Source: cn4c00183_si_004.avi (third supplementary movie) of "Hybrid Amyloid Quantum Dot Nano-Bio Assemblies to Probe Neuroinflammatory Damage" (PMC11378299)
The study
The authors build ABQDs, CdSe/CdS quantum dots in lipid-PEG micelles carrying the first 16 residues of amyloid-beta, as stand-ins for spherical amyloid oligomers, and test how neurons and glia respond to them. PEGQDs are the same micelles without the peptide.

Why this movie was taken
It is the ABQD condition of a three-way comparison. Primary mixed rat hippocampal neurons and astrocytes (18-21 days in vitro) were primed for 10 min with 10 nM ABQDs, then given 30 mM KCl to induce a calcium transient. Green is Fluo-4 AM, a dye that brightens when intracellular calcium rises. Single panel, inverted microscope, 100 ms exposures every 20 s; the printed clock runs from 0 to 720 s. The exact frame of KCl addition and the scale are not given.

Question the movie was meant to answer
How does intracellular calcium behave over time, and in which parts of the field, in a culture primed with ABQDs and given KCl?

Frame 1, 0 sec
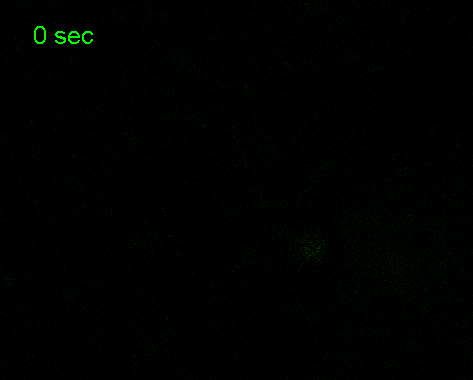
The culture shows no strongly lit cell, which fits calcium near rest but does not prove it. Hippocampal neurons, networked through synapses after about three weeks in vitro, share the dish with astrocytes, and both normally hold cytosolic calcium near 100 nM by pumping it out of the cell and into the ER. The near-black field cannot report that baseline, because the display seems to have had an early image subtracted: one cell-sized patch is blacker than the noise around it, as a brighter reference would leave it.

One compact, soma-sized spot stands out, with a broader, diffuse glow beside it. The spot is probably a cell body whose Fluo-4 signal is slightly above the reference, through higher calcium or a small shift in focus. The black patch is more likely a cell than a gap or a poorly loaded area. Fluo-4 alone cannot tell neurons from astrocytes here.

Raising potassium to 30 mM should depolarise neurons and open voltage-gated calcium channels. In other cultures, the glutamate and ATP then released recruit astrocytes through receptors that empty ER stores. The experiment asks how cells primed with ABQDs handle that load: how high calcium climbs, where, and whether it is cleared. Whether ten minutes of priming has already raised resting calcium cannot be judged from an image that shows only change.

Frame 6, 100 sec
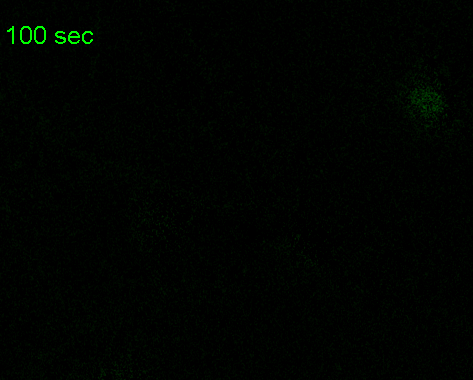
Individual cells are drifting in different directions, with no culture-wide calcium transient yet. The cell at the site of the large dark patch gains Fluo-4 signal steadily, from its edge at 20-40 s to a filled, angular soma at 60 s, and is the brightest by 100 s.

Two other cells, one mid-field and one at the edge, brighten weakly, while the soma lit at the start and its neighbouring glow fade. If these are calcium changes, slow entry or store release is outpacing pumping in some cells, while clearance wins in others. But calcium should cross a soma within seconds, so an edge-first rise lasting 20-40 s probably reflects focus drift or background subtraction, which would also explain the blank patch. Somata in the vehicle movie drift in a similar weak, uneven way before stimulation, so ABQDs are not needed to explain it.

Potassium depolarisation should lift many neurons within a frame or two, so KCl has probably not yet taken effect.

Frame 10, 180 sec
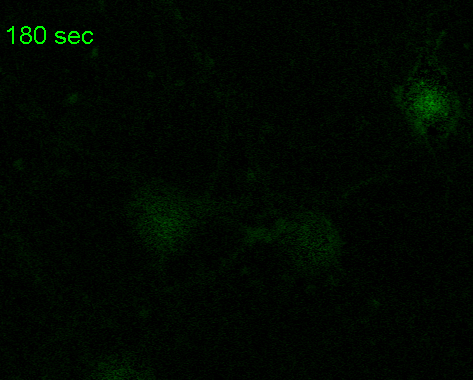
The culture keeps drifting upward slowly rather than firing, so KCl has probably still not reached it. The brightest soma gains Fluo-4 signal in every frame, as does the angular mid-field soma from 120 s, and the soma at the field's edge brightens too. The rounded soma that was lit at the start and then faded reappears, filling in mainly from 140 s. Fine processes emerge by 140-180 s, their tapering shape suggesting neurons, though astrocytes cannot be excluded.

The gain is tiny: the field's mean rises by less than 2% of the display range over 80 s. Voltage-gated channels open within milliseconds, so 30 mM potassium should lift the cells much faster and further. Slight resting calcium entry or spontaneous activity could contribute, but slow focus drift against a subtracted image is at least as likely, and could also sharpen the processes.

The rounded soma shows a rim at 140 s before its centre fills, which free calcium diffusion through a soma would not produce over 20-40 s. A vehicle-treated soma also brightens as a rim round a dark centre before stimulation, so this pattern is not a sign of ABQD action.

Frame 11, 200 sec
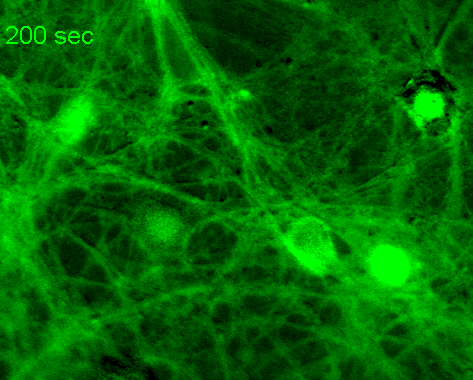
The culture fires its first true network-wide calcium transient, within a single 20 s interval. Fluo-4 signal jumps in several somata and throughout a dense web of processes that was almost invisible at 180 s. This is what 30 mM KCl should do: depolarise neurons together and open voltage-gated channels along somata and neurites, where thin processes fill quickly because they have much membrane for their volume. Astrocyte processes may contribute, probably through released glutamate and ATP.

Responses are uneven. The rightmost soma and an elongated soma among the fibres, both undetectable at 180 s, now saturate, hiding their peaks. The angular soma rises clearly but stays below saturation, whereas the one at the field's edge gives way to a dark patch. Different channel density, dye loading or cell type could explain this, but the ragged dark rim around the earlier brightest soma suggests background subtraction distorts these sites.

The vehicle and PEGQD cultures also light up across somata and processes by 200 s, so this transient does not need ABQDs, and ABQDs have not abolished it. With one field each and unknown display scaling, peak heights cannot be compared.

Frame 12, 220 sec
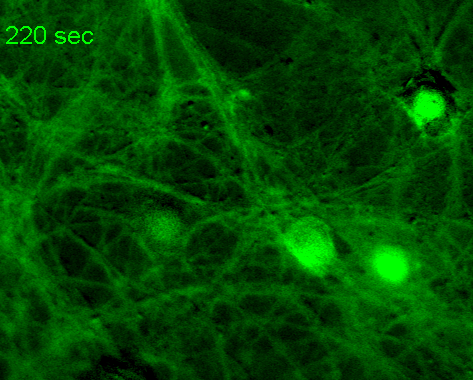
The culture is already clearing calcium, so the network-wide peak was brief and fell somewhere between 180 and 220 s. Fluo-4 dims across most of the process web, by about 30%, while the same fibres stay sharp in the same places, which makes loss of focus an unlikely cause. Potassium is probably still high, so channel inactivation is probably cutting entry while plasma-membrane pumps, sodium-calcium exchange and uptake by ER and mitochondria remove the load. Thin processes should clear quickly, having much membrane for little volume.

Cell bodies diverge sharply. The elongated soma among the fibres, saturated at 200 s, sinks almost into the surrounding mesh within 20 s. The rightmost soma still saturates, but over less than half its former area, so its calcium is probably falling too. The dark-rimmed soma loses about a third of its saturated area, though background subtraction makes it hard to read. The large soma beside the rightmost one fills more evenly, possibly late nuclear or store calcium, though subtraction could also do this. Prolonged elevation in some somata could reflect ABQD stress, cell type or simply maintained depolarisation: vehicle-treated somata are still saturated at this time as well.

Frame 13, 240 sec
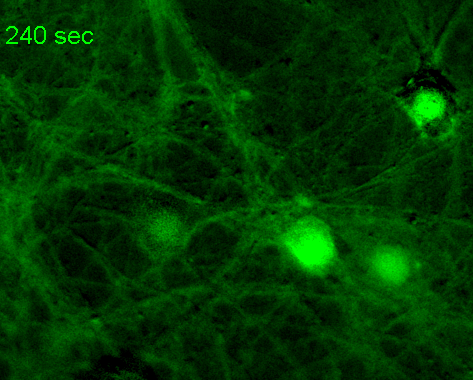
The cells now handle the same potassium load in opposite ways. The process web keeps dimming, so clearance still exceeds entry in most neurites. One compact soma saturated at 220 s drops to a moderate, even glow within 20 s, which supports the suspicion that saturation was masking its decline. Its unchanged outline suits calcium removal, though dye leakage would look similar.

The larger soma beside it climbs instead, with Fluo-4 now saturating much of its cell body, and a small spot where processes meet just above it also lights up. A field-wide change in focus, bleaching or illumination would not easily drive neighbours in opposite directions, so this is probably a genuine late rise. ER store release, or a delayed astrocyte response to glutamate or ATP, could produce it; so could failing clearance in an ABQD-stressed neuron, but one cell cannot show that. The dark-rimmed soma stays high with slight dimming, and the faint soma within the mesh barely changes.

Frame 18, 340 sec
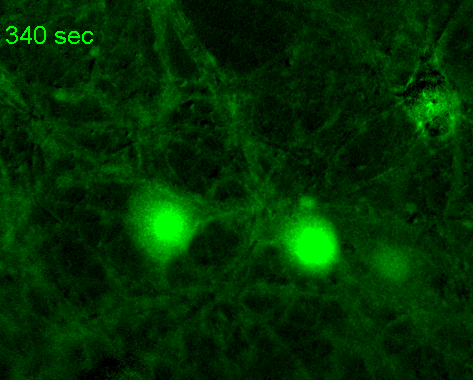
A second, slower calcium phase is now building in selected cell bodies while the rest of the network keeps clearing. The broad, angular soma, which had dimmed modestly after the KCl peak, regains Fluo-4 signal in every frame, fastest after about 280 s. Its centre saturates by 320-340 s, and its tapering outline and short process emerge. The large soma's saturated area grows until 300 s and then holds, so its late rise is sustained.

The elongated soma that had sunk into the fibres behaves differently: it relights weakly at 260 s, fades by 280 s, and brightens again at 300 s mainly along the broad process leading from it. Such repeated, brief rises suggest entry in bursts or pulsed store release, as in a spiking neuron or an oscillating astrocyte; 20 s sampling cannot decide.

The broad soma's 100 s climb is too slow for synchronous channel opening. Entry or ER release may be gradually outpacing removal, or this may be a delayed astrocyte response. In other neurons, excitotoxic glutamate causes delayed loss of calcium control (PMC9313431), but vehicle-treated somata also dim and then brighten again minutes after KCl, so ABQDs are not required. The bright centre may be nuclear calcium or simply thicker cytoplasm.

The rightmost soma fades to a low at 300 s, then rebounds a little, and the dark-rimmed soma declines. Fine processes dim but also blur, so focus drift may exaggerate both the rises and the losses.

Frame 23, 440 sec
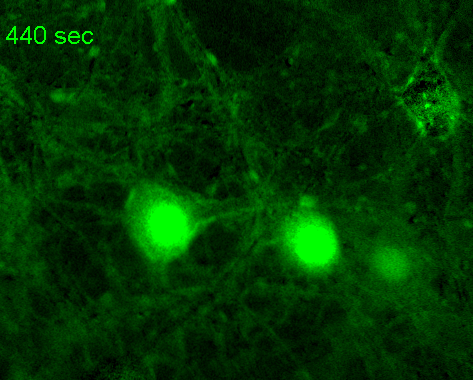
The second calcium phase is levelling off at a high plateau in the two brightest cell bodies. The broad soma gains Fluo-4 signal quickly to 360 s and more slowly to about 400 s, then changes little. The large soma stays saturated throughout. A stable plateau suggests that entry or store release now roughly balances removal, rather than calcium control collapsing further. In other neurons, high potassium keeps calcium elevated for as long as it is present, largely through L-type channels (PMC7711227), so a plateau need not mean injury. Saturation hides any continued rise at the centres, but the unsaturated outer cytoplasm of the broad soma also steadies. Both cells keep their outlines without obvious swelling or sudden dye loss, so nothing shows membrane rupture.

The elongated soma among the fibres and its process flash again at 360 s and are dim by 380 s, so that cell can still raise and clear calcium repeatedly. The rightmost soma partly recovers, by roughly 40% from 340 s. The dark-rimmed soma loses its bright interior, probably by calcium falling, though background subtraction makes that cell unreliable.

Small bright beads stand out along some processes. Neurites bead in this way under excitotoxic stress in other cultures, but the broad soma's edge and process sharpen too, so refocusing may simply be revealing existing varicosities. Vehicle-treated processes show beads as well, so they cannot be credited to ABQDs.

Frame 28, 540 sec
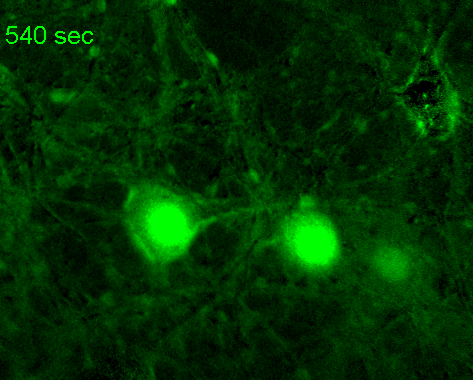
The two brightest cell bodies hold their calcium plateau for another 100 s, and the rest of the culture is nearly steady until 520 s. Entry or store release still roughly matches removal in both plateau cells, although saturation hides modest shifts at their centres. Both keep their dye and outline, which argues against membrane rupture.

At 540 s the process web, the spaces between fibres and the unsaturated cytoplasm of the bright cells dim together in one frame, by about 7% on average, and both saturated cores shrink slightly. Independent cells would not clear calcium in such exact step, so a small change in focus or illumination is the likelier cause. The same step could account for the dimming of the broad soma's outer cytoplasm and for its rounder, more distinct core. The core is probably the nuclear region, where Fluo-4 often reads brighter.

The rightmost soma holds to about 500 s and then fades a little, starting before that step, so its earlier recovery was not sustained. The dark-rimmed soma empties further, most abruptly at 540 s, which makes falling calcium there uncertain; its patch also resembles the pre-stimulus one, as expected if an early image was subtracted. The beads stay in place without obvious multiplication, which weakens the case for progressive neurite beading.

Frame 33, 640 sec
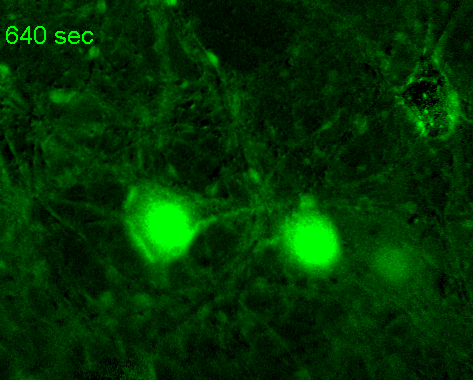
The two brightest cell bodies still fail to return towards rest, about seven minutes after the KCl transient, and calcium in the broad soma may be creeping up again. Its saturated core widens by about a fifth and its outer cytoplasm gains Fluo-4 signal, both passing their levels before the field-wide dip at 540 s. Its neighbour's saturated area only recovers to about what it was before that dip, so that cell may not have changed.

The rightmost soma keeps fading gradually, so removal still exceeds entry there, although dye loss or bleaching could contribute. Opposite trends in nearby cells argue against a uniform illumination change, but the gains are small enough for slight refocusing to matter.

Continued entry through incompletely inactivated channels is the simplest way to sustain the high cells if potassium remains raised; glutamate receptors or weakened pumping could add to it. They keep their dye and outlines, so prolonged calcium elevation has not visibly become lysis. The process mesh and its beads change little, giving no sign of a new network-wide transient or spreading neurite damage.

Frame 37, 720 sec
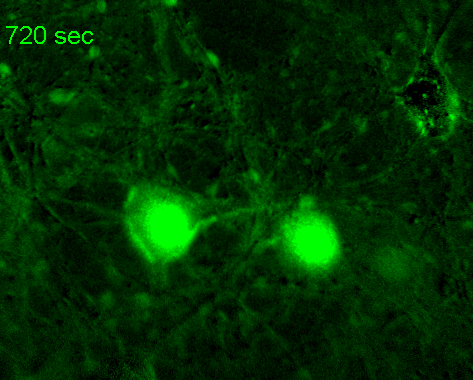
The culture ends the recording split between cells that recover and cells that do not. Almost nine minutes after the KCl transient, the two brightest somata still hold their high-calcium plateau. Their saturated cores end no wider than at 640-680 s, and the broad soma's outer cytoplasm levels off. Entry or store release probably still balances removal, though saturation hides small changes at the centres.

The rightmost soma fades gradually until it barely stands out from its surroundings. Continued pumping probably explains this, and the lack of a sudden drop argues against rupture, but slow dye leakage or bleaching could contribute. Processes along one edge of the field brighten for a single frame at 700 s, a small local event; the rest of the mesh stays dim, with no second network-wide transient.

Overall, ABQD-primed cells fire a brief shared transient, then sustained calcium persists in only a few cell bodies. That pattern would fit locally impaired calcium handling, but vehicle and PEGQD cultures also end with a few bright somata above dim processes. Maintained depolarisation or cell type can therefore produce it without the peptide, and this single field cannot show an added ABQD effect.

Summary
Resting neurons and astrocytes keep cytosolic calcium low by pumping it out of the cell and into stores. High potassium depolarises neurons, opening calcium channels. Here Fluo-4 is dim at 0 s and drifts weakly until 180 s. By 200 s calcium has risen across several somata and a dense process web, probably through KCl-driven channel entry, perhaps with astrocytes recruited by released transmitter. By 220-240 s most processes are dimming, so clearance already exceeds entry.

A slower phase follows in two cell bodies. The large soma climbs by 240 s. The broad soma dims modestly after its first response, then climbs from 260 to 340 s. Both stay high to 720 s, while the rightmost soma falls, partly recovers around 440 s, and fades almost to background. An elongated soma among the fibres peaks at 200 s, sinks into the mesh, and relights briefly at 260 s, 300 s (mainly along its process) and 360 s.

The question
The movie answers this partly. In this field, calcium rises briefly almost everywhere (200 s), falls in most processes and some somata (220-240 s), then rises late and stays high in two somata (340-720 s). The contrast between 200, 240 and 540 s shows this best; opposite changes in neighbouring cells argue against a field-wide artefact, although a small dimming of the whole field at 540 s probably is one.

The control movies, identified by file order, behave alike in outline. Vehicle and PEGQD cultures both light up by 200 s, their processes then dim, and a few somata stay bright to 720 s. Some vehicle somata even brighten again at about 420-480 s. Other work finds that high potassium keeps neuronal calcium raised for as long as it is present (PMC7711227). Neither the transient nor the persistent somata therefore require ABQDs.

Whether ABQDs change peak height, the number of persistent cells or their duration cannot be judged: there is one field per condition, display scaling is unknown, several somata saturate, and 20 s sampling may miss the maximum. Probable background subtraction makes the dark-rimmed soma unreliable, and Fluo-4 gives neither absolute calcium nor cell type.

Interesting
1. The two persistent somata were not fully saturated at 200 s, whereas the rightmost and elongated somata saturated early and fell. Late risers may be astrocytes, neurons held depolarised, or neurons losing calcium control. Confidence is moderate in the pattern and low in the cause. Imaging with lower gain, then staining for MAP2 and GFAP, would test cell type across many cells.

2. The broad soma keeps a bright, round core inside dimmer cytoplasm, as does a soma in the PEGQD movie. In hippocampal neurons calcium crosses the nuclear envelope freely (PMC1950097), so a lasting difference more probably reflects nuclear dye behaviour or thickness than calcium held in the nucleus. Confidence is low. A nucleus-targeted calcium sensor with confocal sectioning would separate these.

3. The elongated soma flashes repeatedly while its neighbours hold a plateau or fall, so some cells still raise and clear calcium after KCl. An astrocyte oscillating on released glutamate or ATP is possible, as is a neuron firing in bursts. Confidence is high in the flashes and low in the cell type. Faster imaging with sodium-channel, glutamate- and purinergic-receptor blockers added after the first peak would test it.

